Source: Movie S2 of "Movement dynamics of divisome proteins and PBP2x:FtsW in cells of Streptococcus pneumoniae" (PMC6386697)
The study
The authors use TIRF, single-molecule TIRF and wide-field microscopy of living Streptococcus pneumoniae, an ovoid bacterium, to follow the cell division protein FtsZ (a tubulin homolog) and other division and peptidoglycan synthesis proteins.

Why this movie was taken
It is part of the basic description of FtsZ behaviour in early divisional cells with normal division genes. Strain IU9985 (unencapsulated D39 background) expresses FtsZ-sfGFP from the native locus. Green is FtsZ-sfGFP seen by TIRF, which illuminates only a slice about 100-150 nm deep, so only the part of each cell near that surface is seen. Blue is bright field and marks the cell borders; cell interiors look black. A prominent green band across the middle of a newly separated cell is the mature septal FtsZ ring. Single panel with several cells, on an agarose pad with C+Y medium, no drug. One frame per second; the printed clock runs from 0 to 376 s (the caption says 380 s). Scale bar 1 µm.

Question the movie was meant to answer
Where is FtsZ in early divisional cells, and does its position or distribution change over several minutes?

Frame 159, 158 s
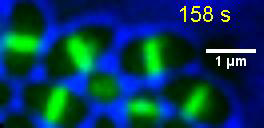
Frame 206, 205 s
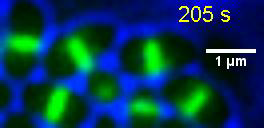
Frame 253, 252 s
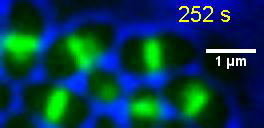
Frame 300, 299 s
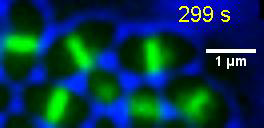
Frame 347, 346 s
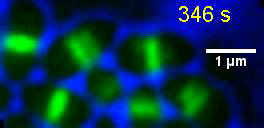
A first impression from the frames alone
A mature FtsZ ring loses its visible arc early, while FtsZ spreads to lines on both sides, in a cell with no obvious constriction. Seen: a sharp oblique band (until about 140 s) becomes thin (150-161 s), then a blurred or bent form (225-257 s), a broad blot (268-290 s), a partly restored oblique band (299 s), and two separate spots near 354 s. The leftmost and lower-left rings stay compact in the same frames, so field-wide bleaching or defocus cannot explain it all. Known: septal FtsZ falls as nascent rings grow in this species. Inference: FtsZ may leave the old ring in reversible bouts, with ring and flanks competing for one pool, and not as a smooth late handover. Cell rolling or lifting out of the thin illuminated slice is the main rival.

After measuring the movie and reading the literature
Old division ring dims as flanking rings form
In one pneumococcus the bright band of the division protein FtsZ loses about 30-40% of its visible, bleach-corrected signal over four minutes while moving FtsZ patches appear on both sides, which is the ordinary birth of the next division rings that the authors already show; whether the old ring feeds the new ones is not tested.

What cannot be tested comes first: no photoconversion or whole-ring view exists here, so whether the old ring's FtsZ feeds the new rings stays open. Two checks also went against my first, wider reading: neighbouring cells do not match the target, and ring loss in Movie S1 depends on the reference cells.

The observation itself holds, in the one cell named. Its band is sharp until about 140 s, then thins while patches appear on lines about 200-240 nm to either side. The 'broad blot' of 268-290 s is a patch sweeping along the outer flank; a later one runs the other way on the inner flank. Corrected with two compact neighbours, the visible ring loses about 30-40%, the flanks rise, and the sum stays near level. Width measurements show no waist forming. Bleaching alone cannot do this, and a roll fits poorly because the two lines change separately while the total is kept.

It is not a rule in this movie. Of four cells with flank patches, only the target shows a large ring loss matched by flank gain; two keep most of their ring and one dims as a whole. In Movie S1, six of six cells chosen for nascent rings gain flank signal under every reference set. Their rings fall to 0.67-0.86, but to 0.76-0.96 under another set; and a compact cell falls to 0.62 with no flanks at all. In five of six, flanks gain more than the ring loses, so a simple transfer does not balance.

The first reader's reversible bouts are not supported. Slow trends oppose, but the detrended ring and flanks are uncorrelated in the target, by a method that recovers a planted exchange; one neighbour gives a weak, spacing-dependent anticorrelation. Passing patches and the mature-ring dips and recoveries plotted in Fig. S7 are enough.

This is what the movie was published to show. Its caption names nascent rings either side of mature rings; Fig. 2A shows band, blot and three spots; Fig. S8 repeats it with other tags and Fig. S16 with EzrA and FtsA. The discussion proposes early transfer of a fraction of FtsZ, mainly by depolymerisation, and PMC8687745 states that septal FtsZ falls as nascent rings fill. What is left is one cell's corrected numbers, from clipped, contrast-adjusted video.

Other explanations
1. Rolling, lifting, or a local change in the visible arc: about 8%. For: LM and S1 cell c6 lose ring and total together, so whole-arc changes of this size occur. Against for the target: corrected total is 0.90-1.17 of start, the two lines change separately, the residual ring stays in place.
2. Bleaching or defocus alone: about 2%. Two compact cells under the same light bleach in place.
3. Fast reversible exchange for one pool: about 4%. No detrended anticorrelation in the target; UM -0.27 to -0.53.
4. Abrupt streaming as in mapZ mutants (Fig. 6B): about 1%. Tracks here run parallel to the ring.

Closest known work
PMC6386697 (source; opened): nearest. Same strain, movie and sequence; Fig. 2A and Fig. S8 show it directly. Left over: only the corrected ring-flank numbers.
PMC8687745 (passages opened): states that FtsZ on MapZ rings increases while septal FtsZ decreases and disappears before septation is complete, citing Tsui 2014 and the source.
Li 2018 on S. mutans (not opened; known through the two papers above): late concerted streaming instead.

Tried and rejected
Withdrawn from my first report: that S1 cells lose '17-39%' while compact cells do not. In that measure's last block compact c1 and c2 also fell 22-23%, and those cells define the correction. Recomputed for 400-540 s against 60-120 s with five reference sets: nascent-ring cells 0.67-0.86 of start and c1, c2, c4 0.84-1.00 (default set); 0.76-0.96 with c1+c2; 0.63-0.80 with c1+c4. Groups overlap, c5 rises to 1.15 and c6 falls to 0.62 with no flank gain. Flank gain (+52 to +187 against -25 to +8) separates the groups in every set; ring loss does not.
Fixed boxes gave ring-flank r=+0.50 through light spill; replaced by unmixing. Threshold area of the cell failed as the blue channel faded. Patch-centroid slopes are below the paper's 32 nm/s leading-edge speed and are not used as velocities.

